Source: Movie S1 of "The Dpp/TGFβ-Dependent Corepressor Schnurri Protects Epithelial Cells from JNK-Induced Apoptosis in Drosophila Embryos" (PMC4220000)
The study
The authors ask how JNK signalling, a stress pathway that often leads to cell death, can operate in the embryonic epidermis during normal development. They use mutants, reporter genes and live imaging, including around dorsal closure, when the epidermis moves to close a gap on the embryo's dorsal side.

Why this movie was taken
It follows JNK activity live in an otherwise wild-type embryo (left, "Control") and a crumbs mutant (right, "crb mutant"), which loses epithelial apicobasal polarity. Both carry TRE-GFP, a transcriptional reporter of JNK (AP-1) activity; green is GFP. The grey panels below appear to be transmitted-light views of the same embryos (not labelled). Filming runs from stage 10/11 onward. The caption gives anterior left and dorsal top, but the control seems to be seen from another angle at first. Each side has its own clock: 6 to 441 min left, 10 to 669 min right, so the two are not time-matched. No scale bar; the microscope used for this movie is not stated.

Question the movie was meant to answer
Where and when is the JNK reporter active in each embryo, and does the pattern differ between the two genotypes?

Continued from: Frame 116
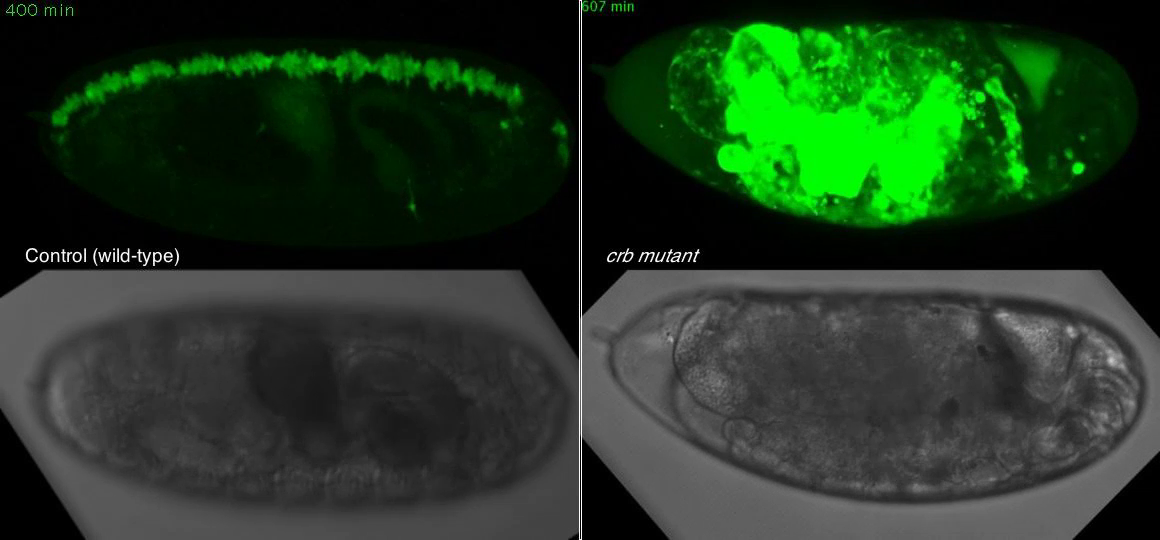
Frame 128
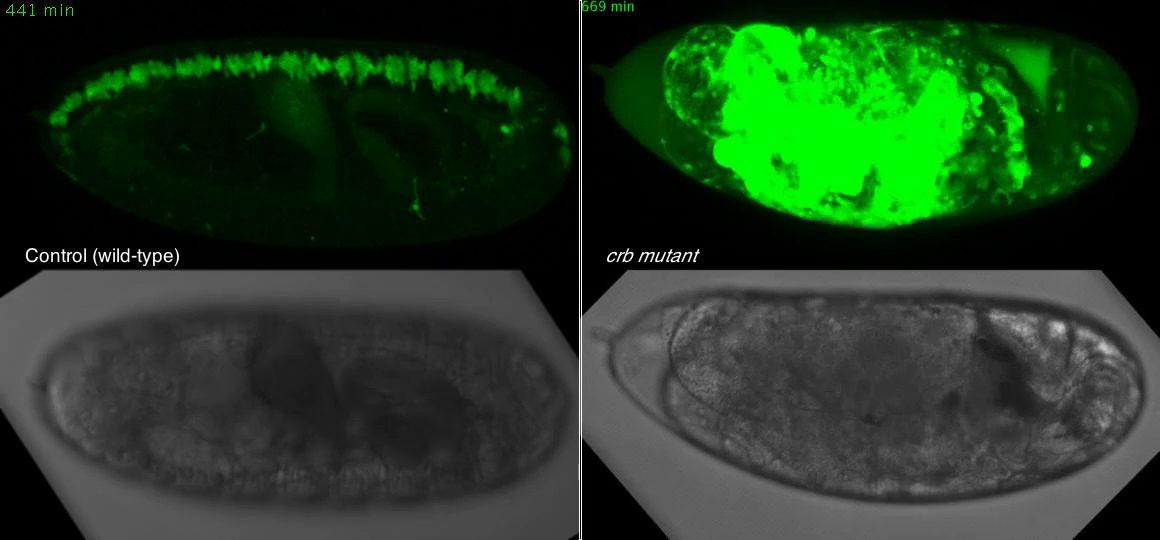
The *crb* remains keep gaining GFP without moving. Tissue beneath the large blocks brightens gradually until much of it merges with them, while the blocks themselves barely shift, so renewed rolling is unlikely. JNK-driven production in surviving cells is possible, but fluid inside the anterior and posterior eggshell brightens by about a third as well, so GFP leaking from damaged cells probably contributes. The unsaturated posterior strand hardly changes, which argues against a general rise in display brightness. The cleft narrows and partly fills. Anteriorly, the lobe expands slightly and gains bright spots, while its smaller neighbouring vesicle loses its outline in transmitted light, perhaps as they fuse or one collapses. The beaded strand and loose bodies persist, and no dorsal seam has formed.

The control's dorsal seam remains continuous and narrow, with transverse bars now more distinct. The posterior branched cell no longer gains brightness but extends its fine processes, again without moving, consistent with a neuron. A second small branched cell lies farther anterior, and a few faint specks appear. Reporter therefore exists sparsely outside the seam, but without the mutant's widespread signal or tissue fragmentation.

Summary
In dorsal closure, known from other work, JNK activates AP-1 in the dorsalmost epidermal cells, whose flanks then meet over the amnioserosa. TRE-GFP reports that transcription with a lag, and its GFP persists.

The control's leading-edge cells carried the reporter at 6 min and formed a comb-like band around an eye-shaped gap by 92 min. The gap narrowed at a steady pace, shortened from both corners, consistent with zippering, and was gone by 198 min. The seam then stayed continuous to 441 min, stretching headward as expected of head involution, while the yolk-filled gut became subdivided.

The *crb* epidermis already carried reporter through lateral and ventral regions at 10 min, with the germ band apparently still extended. It shed rounded bodies from about 36 min. From about 70 to 207 min the embryo probably rolled, hiding the first flank and exposing the other by 171 min. That tissue clumped, rounded up by 467 min and never formed a seam. Smaller rolls followed, backward to about 378 min and forward at about 490–540 min. GFP then kept rising with little movement, until reporter-bearing tissue filled much of the visible trunk at 669 min. Polarity loss thus accompanied widespread reporter and epithelial breakdown. Cell death is likely, as *crb* nulls show widespread apoptosis in other work (PMC5829512), but it is unmarked here.

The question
The pattern clearly differs, but the movie answers the question only partly. In the control, the reporter is mainly in leading-edge cells (6 to 181 min) and the fused dorsal seam they form (198–441 min). A small posterior group is present from 6 min, and sparse branched cells appear from about 318 min. In *crb*, reporter extends through lateral and ventral epidermis at 10 min, and remains in clumped tissue from 171 to 669 min. Onset is missed because both embryos already express GFP. Persistent GFP, saturation in the mutant, rolling and probable GFP leakage hide when JNK turns off or rises. One embryo per genotype, differently oriented and not time-matched, cannot show variability, nor whether JNK causes the breakdown.

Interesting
1. The control has a second reporter-positive site at the posterior end. It is continuous with the rear corner of the gap at 6 min, moves tailward, is separate by about 47 min and persists to 441 min. It could be a second developmental JNK site, perhaps in the anal or terminal epidermis. Its presence is fairly certain, its identity is not. Test with tissue markers and Basket inhibition there.

2. Some *crb* margin cells formed an elongated row around 192 min, then lost it as the tissue rounded up by 467 min. Dorsal-margin identity and elongation may partly survive polarity loss, while adhesion or tension fails later. Moderate confidence, given rolling. Test by imaging E-cadherin and myosin with a margin marker.

3. The fluid inside the *crb* eggshell gains GFP signal throughout: anteriorly it is faint at 301 min and more than three times brighter at 669 min. The glow is even across the fluid and stops at the shell, so leakage from broken cells fits better than glare. Some late signal would then be a poor measure of JNK. Moderate confidence. Test with unsaturated imaging, a membrane-tethered reporter, and caspase and membrane-integrity dyes.

